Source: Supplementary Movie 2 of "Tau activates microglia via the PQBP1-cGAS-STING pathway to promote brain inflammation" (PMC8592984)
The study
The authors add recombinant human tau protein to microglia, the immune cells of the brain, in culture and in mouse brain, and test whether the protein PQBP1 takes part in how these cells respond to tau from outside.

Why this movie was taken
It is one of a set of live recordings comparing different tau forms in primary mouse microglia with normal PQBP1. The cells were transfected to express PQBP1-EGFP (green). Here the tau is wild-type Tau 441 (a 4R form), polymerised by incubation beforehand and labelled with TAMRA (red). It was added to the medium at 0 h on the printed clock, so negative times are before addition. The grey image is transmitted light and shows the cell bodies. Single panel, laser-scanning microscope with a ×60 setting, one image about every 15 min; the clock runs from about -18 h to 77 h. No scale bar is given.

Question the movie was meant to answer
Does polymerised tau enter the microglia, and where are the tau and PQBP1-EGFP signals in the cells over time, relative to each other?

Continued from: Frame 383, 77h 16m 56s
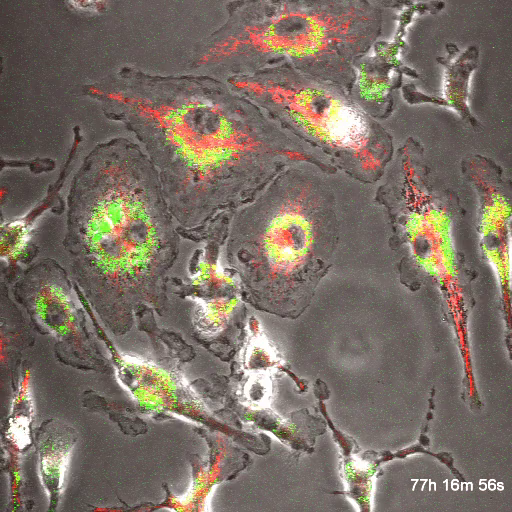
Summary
Cultured microglia crawl by actin-driven protrusion and rear contraction, and they engulf material from the medium. Before tau (-18 to 0 h) they spread, rounded and changed neighbours, while PQBP1-EGFP stayed mostly around dark, nucleus-like areas. After addition, TAMRA-tau appeared over cell bodies by 15 min, was distinct by 2-3 h and strong in most cells by 6 h; TAMRA per cell area kept rising until about 17 h, then levelled off. It collected beside the nucleus and left most of the lamella clear, as expected for endosomes carried inward to lysosomes. From 14.5-17 h in one cell, and about 20 h in several, flat cells also extended tau strands into their lamellae, probably organelles lined up on microtubules. These strands condensed when cells contracted and ran into tails when they elongated. From about 27 h loaded cells arrived, travelled and probed widely. One cell repeatedly put out, left behind and took back a granular body from about 45 h to the end; this looks more like its own lobe or a carried remnant than completed phagocytosis. Most tau signal persisted to 77 h, partly mixed with perinuclear PQBP1-EGFP. Without an untreated control, later behaviour cannot be credited to tau.

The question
Partly answered. Entry is well supported: tau gathers beside the nucleus by 6 h 14 min, travels with crawling cells by 13 h 43 min, and remains at 77 h. Loading is uneven. Location is also fairly clear: PQBP1-EGFP forms perinuclear bands or rings around dark nuclei, while tau lies beside the nucleus, often inside the PQBP1-EGFP band, and extends beyond it as strands (32 h 39 min, 51 h 36 min, 77 h 17 min). The authors describe tau pushing PQBP1-EGFP outward. In the largest cell the PQBP1-EGFP arc is about a quarter wider at 2-5 h than before, but it enclosed a hollow before tau and had widened already at addition, so displacement is possible, not shown. The share of PQBP1-EGFP area also carrying TAMRA rises from about three-fifths at 6 h to four-fifths from 26 h, while only about half of the TAMRA area carries PQBP1-EGFP; strands and tips remain mainly tau alone. Much of this overlap would arise from two signals crowding the same zone. Single-plane overlap cannot establish binding or a shared compartment, and TAMRA cannot show whether the tau is intact.

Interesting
First, PQBP1-EGFP is largely outside the nucleus even before tau, although PQBP1 is known mainly as a nuclear protein. The companion movies show the same before tau, and the authors assign the granules to endoplasmic reticulum. Microglia may hold a cytoplasmic pool ready for sensing, or tagging and autofluorescence may mislead. I am fairly sure of the pattern, unsure of its cause. Untransfected controls, nuclear and reticulum markers, and endogenous PQBP1 staining with a knockdown control would test it.

Second, tau forms lamellar strands from 14.5-17 h. A flat cell in the companion movie with unpolymerised Tau 410 loads strongly but shows no comparable array within 24 h, so polymer may matter, though few cells can be compared. The strands could be tubular lysosomes, organelles on microtubules, or escaped tau bound to microtubules; in human microglia, tau fibrils can escape into the cytoplasm (PMC13053939). The strands are clear; their identity is a guess. LAMP1 and tubulin markers, nocodazole and a galectin-3 damage reporter could separate these.

Third, some PQBP1-EGFP-positive cells stay tau-poor for many hours while moving actively, and one at lower left loads late, between about 38 and 43 h. Uptake receptors or cell state may differ. I am moderately sure, since thickness affects signal. Sorting cells by TAMRA, then RNA sequencing and receptor blocking, would test this.

